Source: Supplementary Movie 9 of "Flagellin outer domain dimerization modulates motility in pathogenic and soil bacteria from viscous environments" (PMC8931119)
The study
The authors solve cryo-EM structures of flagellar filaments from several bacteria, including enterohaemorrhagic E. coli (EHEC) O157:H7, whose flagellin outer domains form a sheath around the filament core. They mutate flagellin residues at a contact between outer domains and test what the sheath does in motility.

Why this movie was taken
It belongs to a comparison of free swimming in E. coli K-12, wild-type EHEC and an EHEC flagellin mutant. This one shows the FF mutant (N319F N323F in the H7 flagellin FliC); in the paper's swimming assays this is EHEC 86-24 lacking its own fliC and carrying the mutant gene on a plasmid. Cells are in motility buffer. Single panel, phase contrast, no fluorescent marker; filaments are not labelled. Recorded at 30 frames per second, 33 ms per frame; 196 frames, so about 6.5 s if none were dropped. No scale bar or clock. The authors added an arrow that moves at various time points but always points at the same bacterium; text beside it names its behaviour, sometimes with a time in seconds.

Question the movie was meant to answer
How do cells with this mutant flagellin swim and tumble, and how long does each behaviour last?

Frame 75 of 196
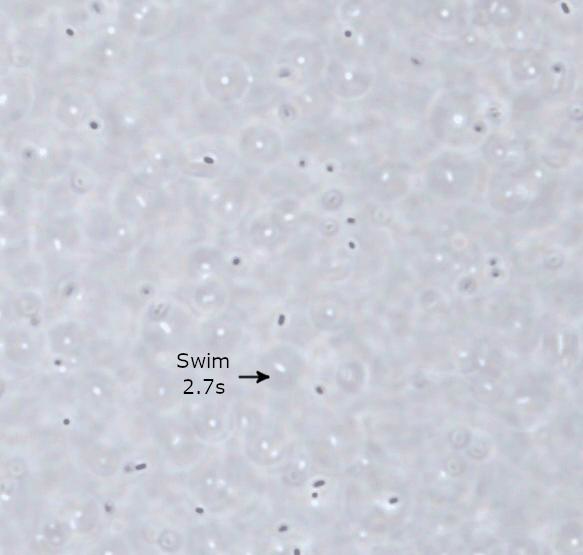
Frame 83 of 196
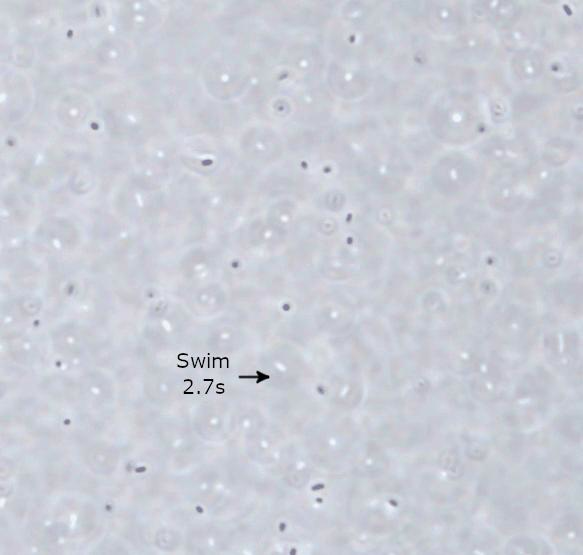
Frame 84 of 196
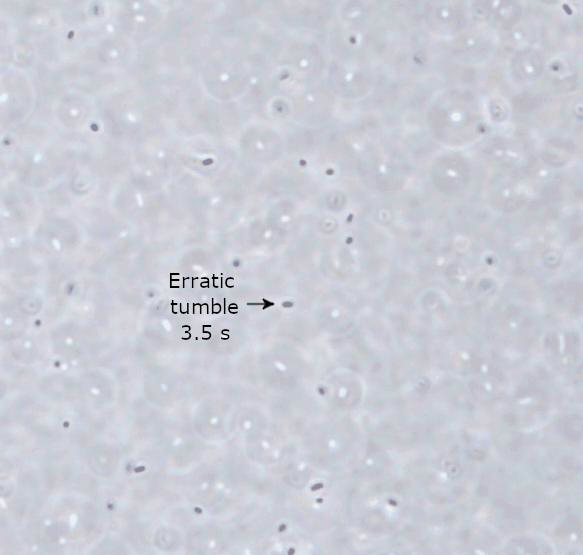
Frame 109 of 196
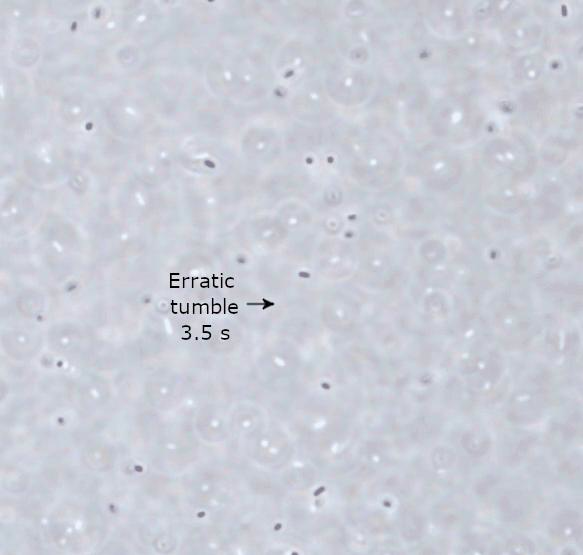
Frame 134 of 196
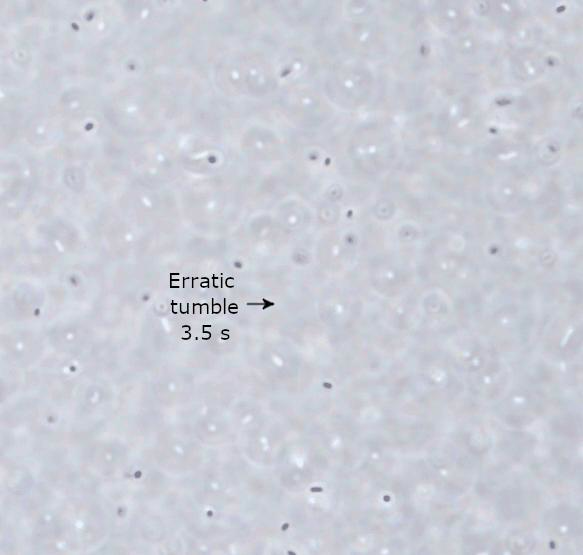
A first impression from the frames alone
The tumbling cell keeps drifting forward, within about 30–40° of its old run heading, while its body turns over. Seen: from frame 84 to 118 the arrowed cell's centre advances at roughly 60% of its running pace. Its net direction is only some 30–40° off the earlier run, although the body goes from lying across the path to end-on to slanted several times. Established: in an ordinary E. coli tumble, translation slows and the heading is usually scrambled. Inference: body orientation and travel direction appear partly uncoupled. A dominant bundle may survive and set the direction while one or more filaments outside it lever the body around. That is a split-bundle or very wide-wobble swimming state, not complete unbundling. If so, the altered outer-domain contact would affect the merging of filaments into one bundle, and the label 'tumble' would hide a third mode between run and tumble.

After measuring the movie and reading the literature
A "tumbling" mutant bacterium still travels forward
In the one flagellin-mutant E. coli cell that could be followed, the first second of a scored tumble still carries it forward at about 60% of its running pace, some 30 degrees off course, while its body flips through every angle; one wild-type cell also flips while travelling straight, just after its tumble.

This rests on one cell and one event. The tests that would settle the cause (labelled filaments, faster imaging, many tumbles) cannot be run on these movies, and a stricter chance test weakened the case for a remembered heading.

An E. coli tumble is usually pictured as a pause: filaments leave the bundle, the body turns on the spot, and a new run starts. The arrowed cell carries a flagellin with its outer-domain contact broken and was scored as tumbling for 3.5 s.

What the first reader saw is there. The cell runs at 2.29 pixels per frame with its body following its path. It then abruptly starts turning over, yet from frame 84 to 118 its centre still advances at 1.37 pixels per frame, 29 degrees off the old course. Its axis is more than 45 degrees off its path in 18 of 35 frames, against 0 of 24 in the run, and restricting to clearly elongated images changes nothing. Drift is excluded: median motion of 40 tracks in the window is zero.

The advance is not steady. Headings over 0.2 s swing from -2 to 94 degrees; two bursts carry the gain, and the old course is gone within one to two seconds. Chance gives p = 0.002-0.012 for the fixed window but 0.015-0.066 once the end point may float.

Controls cut both ways. None of three scored wild-type or K-12 tumbles keeps the old course; two nearly halt. The labelled mutant cell in Movie 3 makes no lasting progress, and a second mutant swimmer here wobbles only moderately. But just after its second tumble the wild-type cell moves straight with its body unrelated to its path; K-12 is unclear. The motion is thus not peculiar to the mutant.

The likeliest account (inference, about 50%) is a loose or sideways propeller that keeps pushing between short reorientations. A series of ordinary tumbles remains a serious rival (30%). Two bundles are possible, as a dried mutant cell shows several filaments, but one misaligned filament suffices.

The paper plots tumble durations, speeds and waveform counts and, in what was read, nothing on travel within tumbles. Partial tumbles with directional memory are known, and so is body motion from unstable bundles. What is left is a new case of a known kind: a caution that hand-scored tumble time may include some propelled swimming.

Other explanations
1. Ordinary tumbles in series, small net turn by chance, window picked afterwards: 30%. For: p up to 0.066 with floating window; headings 2-94 deg per 0.2 s; heading lost soon after; 0 of 3 control tumbles and no lasting progress in labelled FF. Against: bursts near run pace with the body unaligned; cheZ tumblers have 'basically no translational velocity'.
2. Two coexisting bundles (first reader): 10%. For: splayed filaments in wild-type Movie 2; the FF cell in Supplementary Fig. 11b has several filaments pointing different ways (one dried clump-like specimen). Against: no filament visible here; the labelled FF cell shows essentially one filament in the frames viewed, so one misaligned propeller suffices.
3. One or few filaments flipping waveform, thrust angle changing at each flip: 10%, overlaps with the best explanation. For: authors report more switching in FF; Fig. 7b counts FF normal 19, intermediate 11, semi-coiled 3, curly 3+1 in 25 filaments. Against: the labelled FF cell makes little net progress.
4. Flow, identity swap or compression: <2% (a check drift zero).

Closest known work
Nearest: PMC8291660 (opened, passages): wild-type tumbles turn 57-68 deg on average, skewed small; in its model filaments leave while the rest of the bundle stays, 47 deg for one filament. Same: partial unbundling with directional memory. Left as new: one FF cell translating for about 1 s inside a scored tumble with its body uncoupled from its path.
PMC8931119 (source, opened): same cells, prolonged tumbling and switching; no heading or displacement.
PMC3329434 (opened, passages): tumbles as rotational diffusion; cheZ tumblers barely translate. Differs: this cell translates.
PMC6126814 (opened, passages): Salmonella hook-length mutants, faster body rotation and less progress, read as bundle instability. Similar phenotype, different part, population averages.
PMC12173490 (opened, passages): simulated body-bundle wobble angle and loose bundles. Same geometry, no flagellin mutant.
PMC3917375 (opened, passages): cells with one curly CW filament still run 18% of the time. Trapped cells, no heading.
PMC12445082 (title and opening only): flagellin outer-domain chimeras.

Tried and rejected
Two bundles: not testable without label. Claim that the motion is FF-only: rejected (1 wild-type cell shows it). Claim that both controls show it: narrowed, K-12 unclear on elongated frames. Fixed-window p-values: weakened by a scan over end points. Spectrum of body axis (run 7.5 Hz, tumble 4.6 Hz): not used, aliased and short. Automatic tracking failed after about frame 121 (defocus) and locked on the arrow at 137; later positions hand-read. First WT track caught by the arrow, redone. Extra FF tumbles: no other FF cell in the movie was scored; one longer FF cell swims with only moderate wobble, against a general FF trait.

